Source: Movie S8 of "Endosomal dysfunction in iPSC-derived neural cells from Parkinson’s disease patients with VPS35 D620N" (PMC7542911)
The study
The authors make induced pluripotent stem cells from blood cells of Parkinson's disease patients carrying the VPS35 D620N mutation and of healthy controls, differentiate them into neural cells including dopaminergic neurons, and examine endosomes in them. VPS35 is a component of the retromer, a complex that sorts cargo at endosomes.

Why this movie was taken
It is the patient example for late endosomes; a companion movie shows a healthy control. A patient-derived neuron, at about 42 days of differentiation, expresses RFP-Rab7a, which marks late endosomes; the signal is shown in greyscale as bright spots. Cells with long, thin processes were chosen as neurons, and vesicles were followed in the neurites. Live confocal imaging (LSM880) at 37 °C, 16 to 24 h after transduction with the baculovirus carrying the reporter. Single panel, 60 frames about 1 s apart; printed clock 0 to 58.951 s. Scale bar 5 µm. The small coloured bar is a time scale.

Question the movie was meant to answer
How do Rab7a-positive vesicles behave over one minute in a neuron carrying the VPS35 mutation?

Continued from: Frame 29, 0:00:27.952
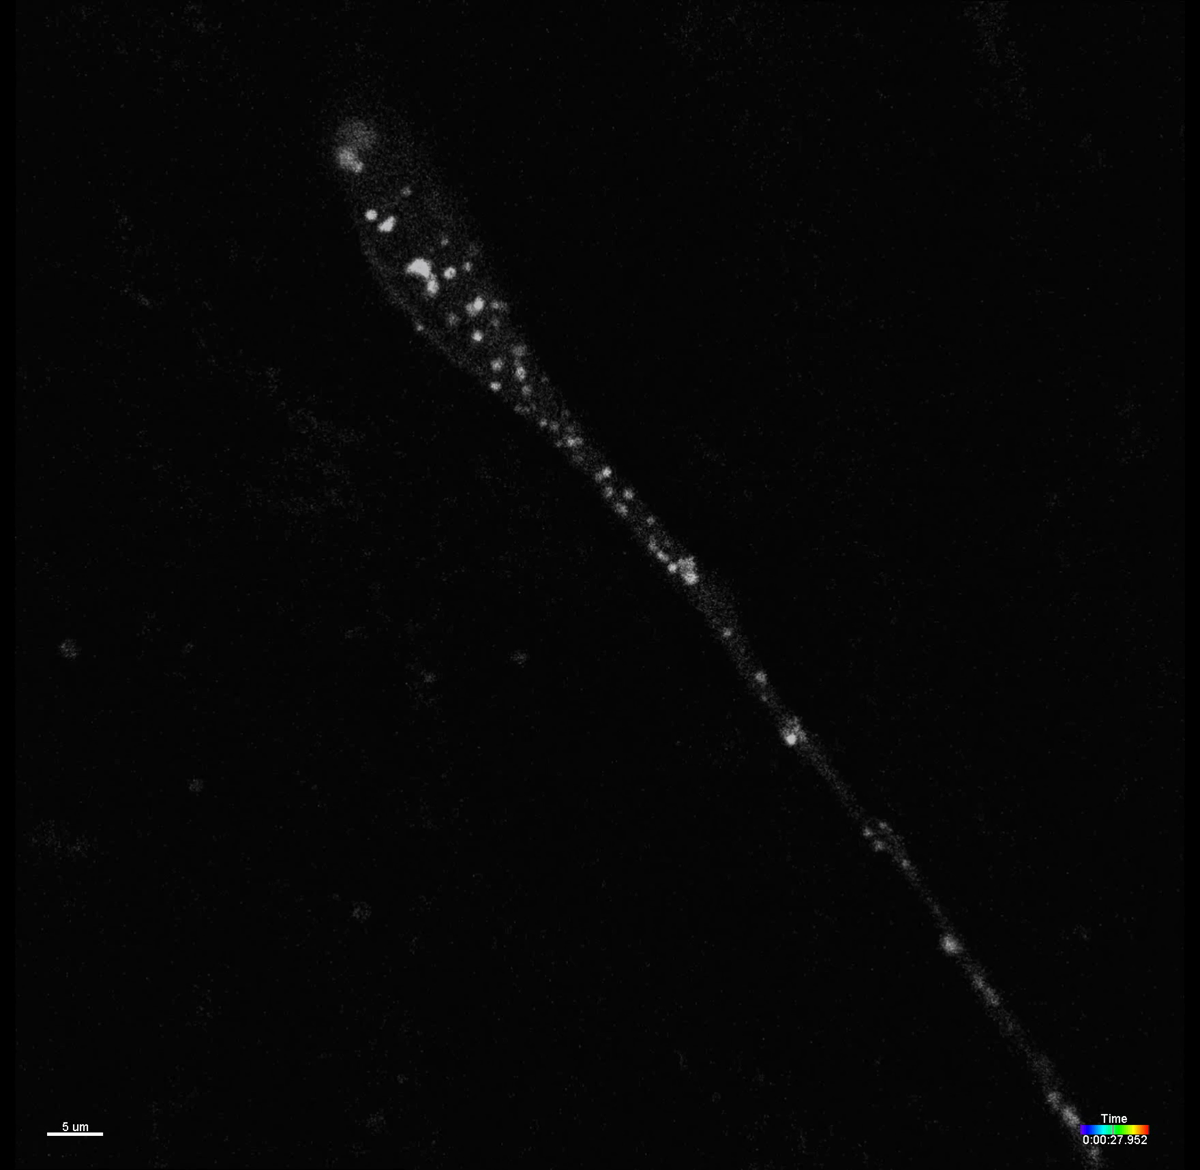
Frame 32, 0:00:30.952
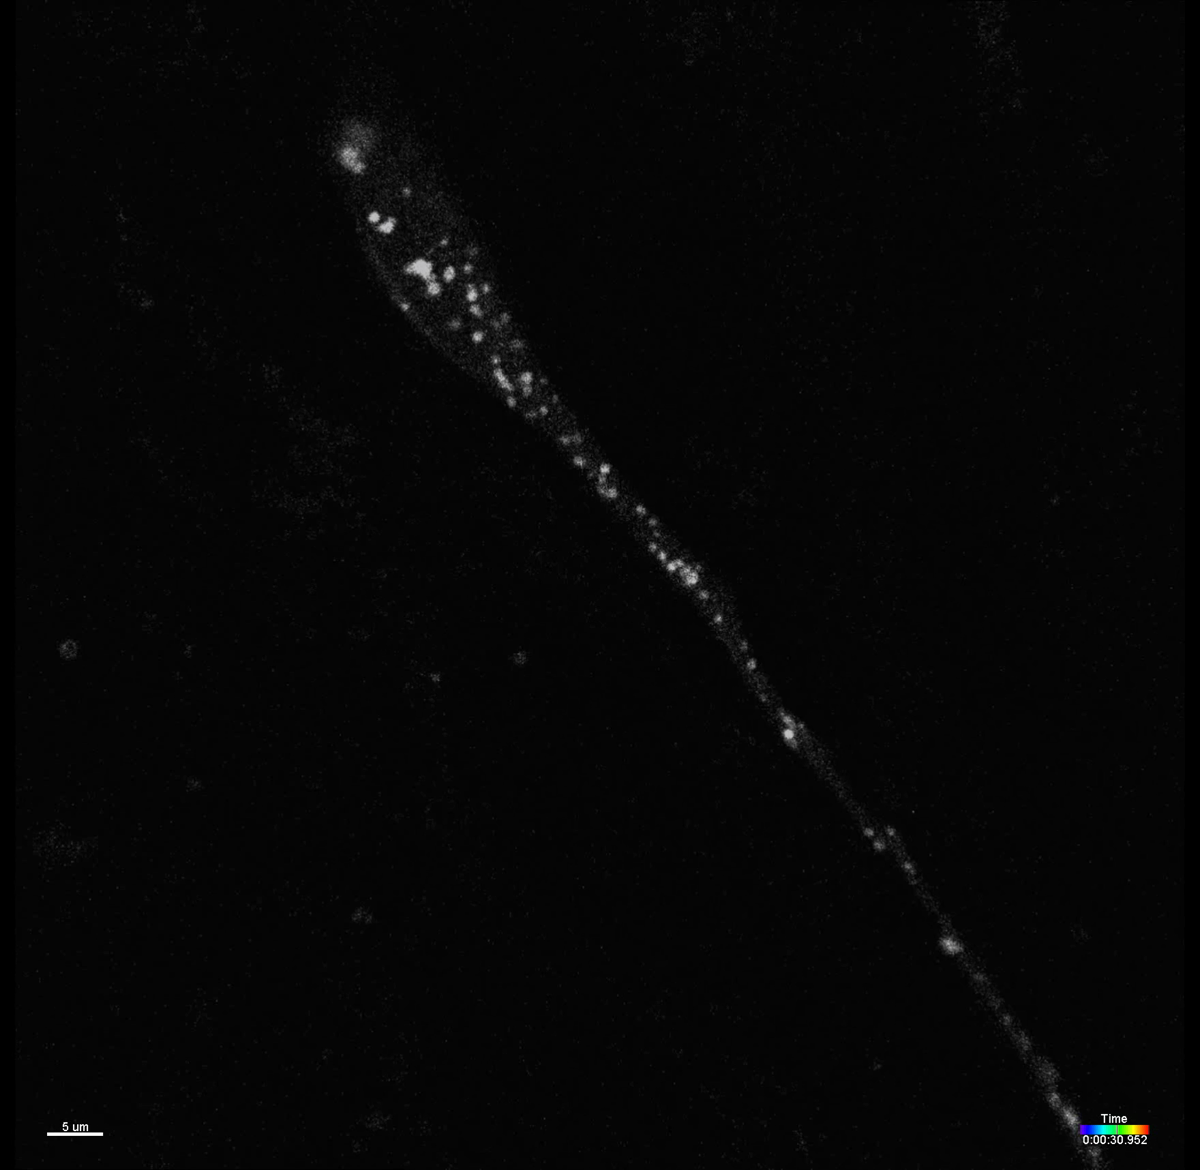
The neuron now moves most of its late endosomes in short, opposed steps while one keeps running outward. Beyond the distal resident, the dim fast endosome covers another 5 µm in three seconds, so it is probably still on one sustained motor-driven run. In the proximal neurite, by contrast, one endosome travels nearly 2 µm somaward and draws up beside a slower neighbour, while an adjacent one moves a similar distance outward.

In the sparse stretch, two endosomes creep inward at about 0.5 µm/s, and a fainter one separates ahead of the second. In the last second another appears just beyond the cluster at the narrowing, probably released outward from it. That cluster loosens but persists, so it probably holds some members only briefly.

The nearer bright resident lurches about 0.5 µm outward and then nearly 1 µm back, while the distal one stays fixed. It is thus held loosely, by a compliant tether or by opposing motors. A dimmer partner stays alongside and distinguishable, favouring docking or crowding over completed fusion. In the soma, one tight group resolves into separate endosomes, and the endosome at the cell edge moves about 2 µm farther from the neurite. Somatic endosomes are thus not all stalled, although the lobed compartment remains in place.

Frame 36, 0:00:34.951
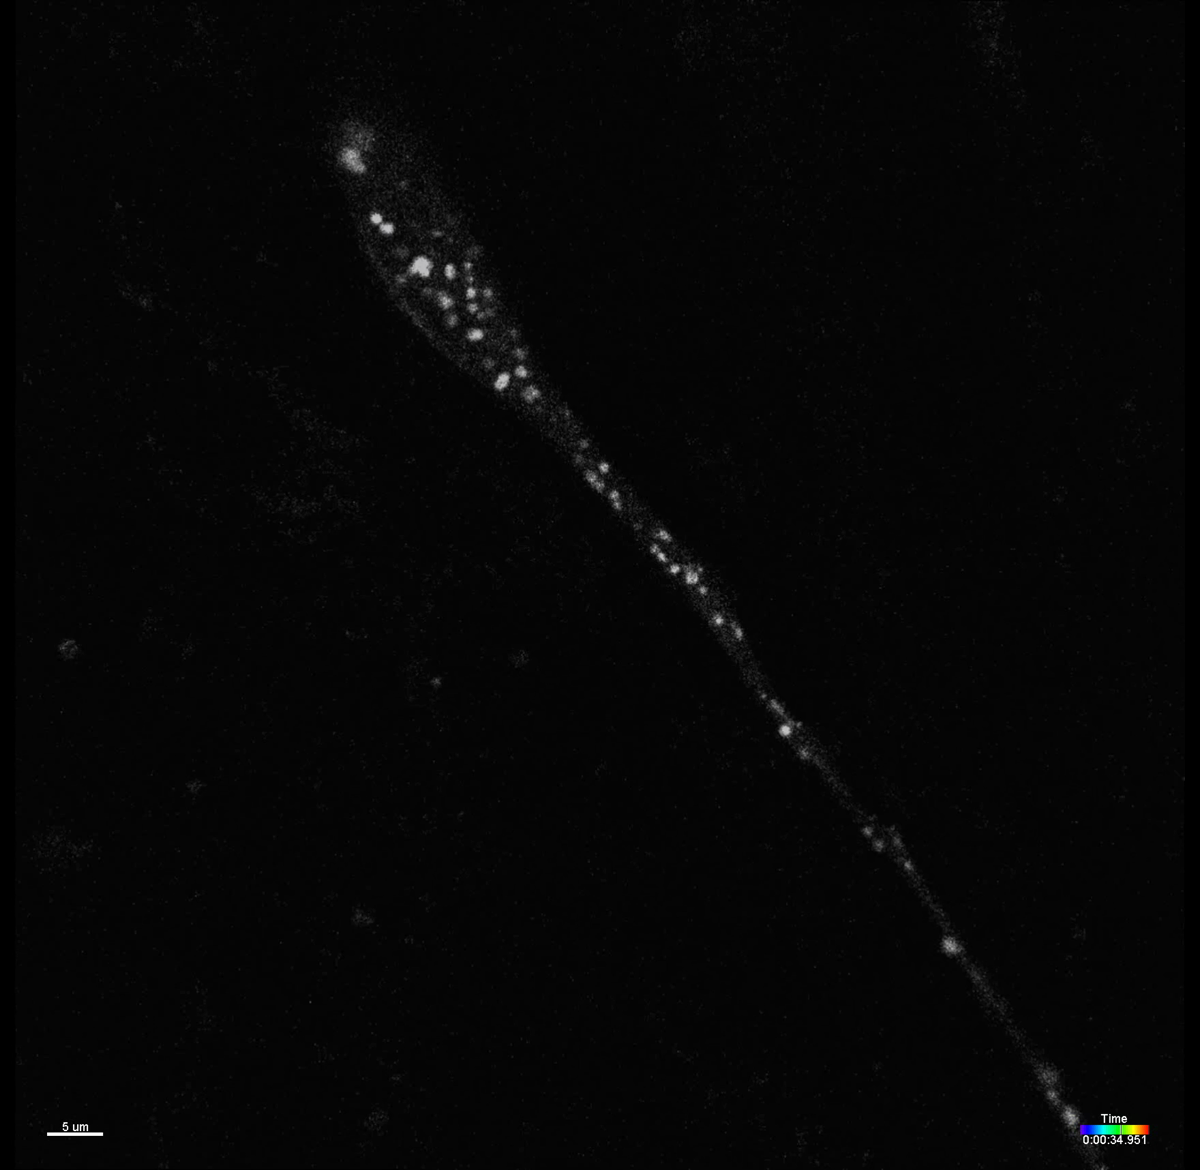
The neuron now releases part of the lobed Rab7a compartment in its cell body. After two seconds with little change, one lobe moves about 1.5 µm toward the neurite base, leaving a rounder compartment behind. The joined state was therefore reversible, which fits docked endosomes, though fission of one larger compartment would look similar. A motor probably pulled the lobe away.

In the neurite, the endosome that had drawn past the nearer resident travels somaward about 3 µm, still at 0.7–0.8 µm/s and probably driven by dynein, and closes on another that hardly moves. On the somal side of the cluster, two small endosomes draw together, become hard to separate, and creep outward more than 1 µm toward it. Endosomes at the neurite base also pack into fewer, brighter spots, by docking, fusion or overlap.

The cluster and distal resident hold position, but the nearer bright resident shifts inward about 1 µm in three seconds and then back by half of that. This repeated swing fits a compliant tether or contending motors. Its dimmer partner slips about 2 µm ahead of it toward the soma, while a fainter endosome now sits about 2.5 µm on its outward side. Persistent sites thus coexist with changing membership.

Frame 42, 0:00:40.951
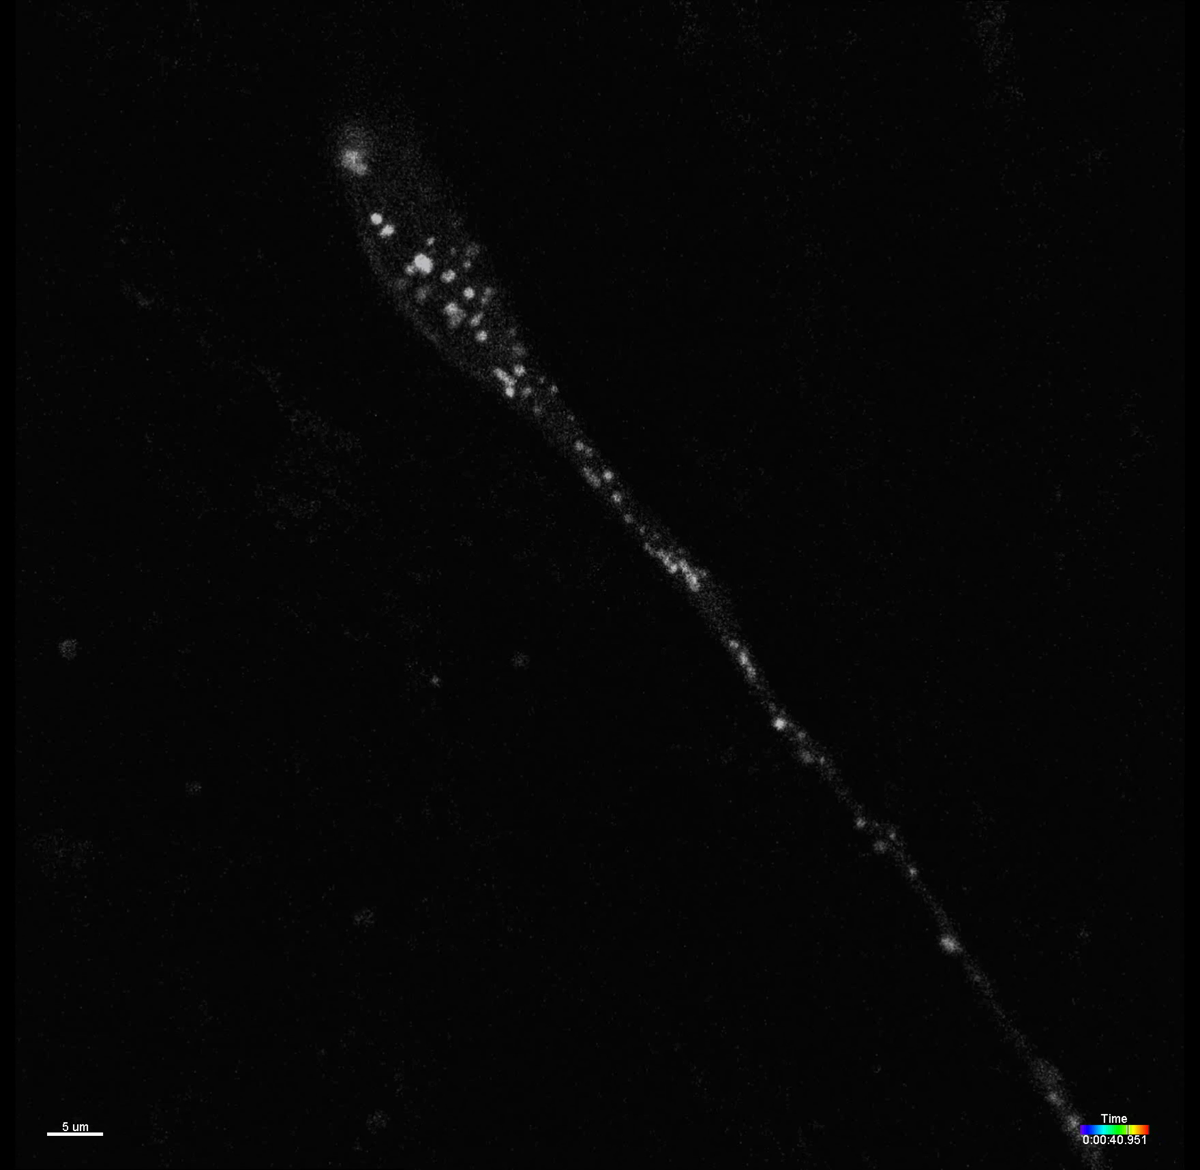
The neuron now brings opposing late-endosome traffic together just beyond the narrowing. The dimmer partner of the nearer resident runs inward more than 4 µm at about 1 µm/s, while another endosome moves about 3 µm outward. Their signals join into a streak, then resolve into at least three spots in a row, so the organelles met without all fusing. Overlap in the thin process could mimic docking.

The somaward traveller meanwhile covers its last 5–6 µm and becomes inseparable from the cluster at the narrowing. Its nearly continuous track leads back about 25 µm to the outer clump where it lay at the start, roughly 0.6 µm/s over 40 seconds. Such persistence past other endosomes suggests sustained dynein pulling if microtubules are plus-end-out. The cluster members pack closer together, leaving a gap to the row beyond.

The nearer bright resident first drifts back outward by half a micrometre, then swings inward more than 1 µm in the last two seconds. The distal resident hardly shifts, so this is real movement about a loosely held site.

At the neurite base, one small endosome probably runs outward 5–6 µm at about 1 µm/s, within the kinesin range, and the bright packed group there opens into separate spots. That makes docking or overlap likelier than completed fusion.

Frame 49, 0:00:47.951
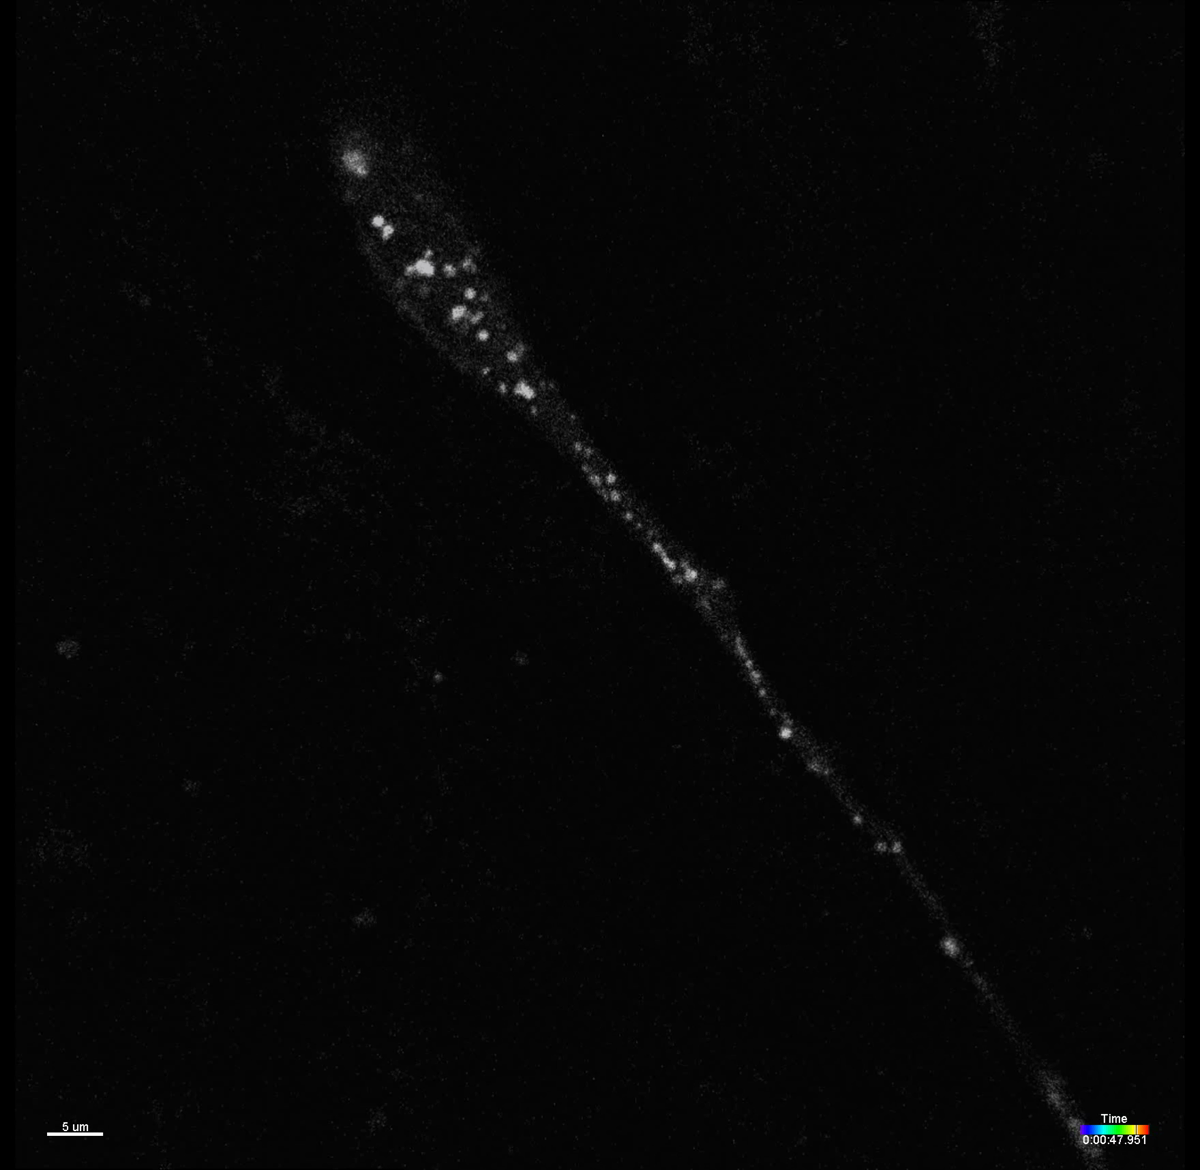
The neuron reverses the nearer bright resident endosome rather than releasing it. After a little more inward creep, it drifts outward about 1.4 µm over six seconds, close to its former place, while the distal resident stays nearly fixed. Like its earlier swings, this slow return fits an elastic tether or a shifting balance between opposing motors.

At the neurite base, a clustered group shifts little for about five seconds, then travels outward nearly 2 µm in the last two and compacts, leaving smaller endosomes behind. Members moving together may be docked and pulled as one unit, probably by kinesin.

Beyond the narrowing, the streak spreads into a row of at least four spots, supporting close packing over fusion. Farther out, one endosome travels inward about 2.5 µm in the second half and becomes inseparable from a neighbour, by docking, fusion or overlap. In the soma, a small endosome draws up beside the largest compartment, so contacts there also re-form.

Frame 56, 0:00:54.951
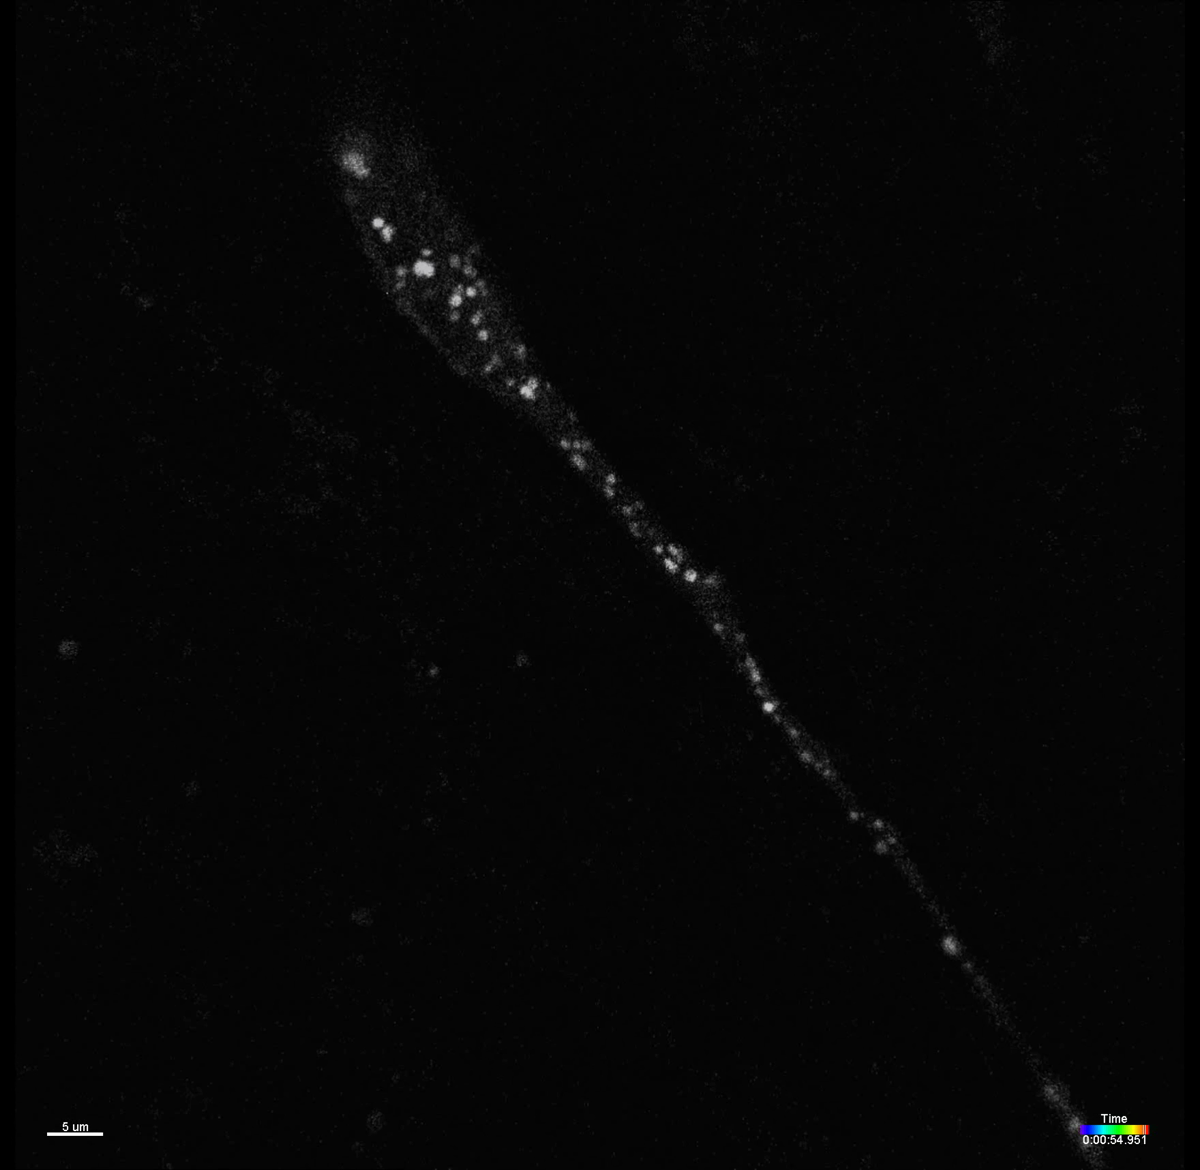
The neuron now releases the nearer bright resident endosome and carries it toward the soma. It holds still for about two seconds, then travels inward nearly 3 µm at a steady 0.5–0.6 µm/s, well beyond its earlier swings of about 1 µm. The distal resident and the brightest member of the cluster at the narrowing stay put, so the neurite itself has not shifted. Loss of a tether, or dynein winning over kinesin, could each produce this onset. Smaller endosomes lie along the stretch it vacated, so presence there does not depend on this resident.

The cluster at the narrowing loosens into separate spots, again favouring docking over fusion. One endosome leaves it outward, covers 5–6 µm in about five seconds, and just begins to turn back in the last second. This run is probably kinesin-driven if microtubules are plus-end-out. At the neurite base, a small group moves inward about 1.5 µm. In the soma, an endosome that had touched the far side of the largest compartment pulls away in the last two seconds, while the one that had drawn up stays close by. Contacts there thus break independently.

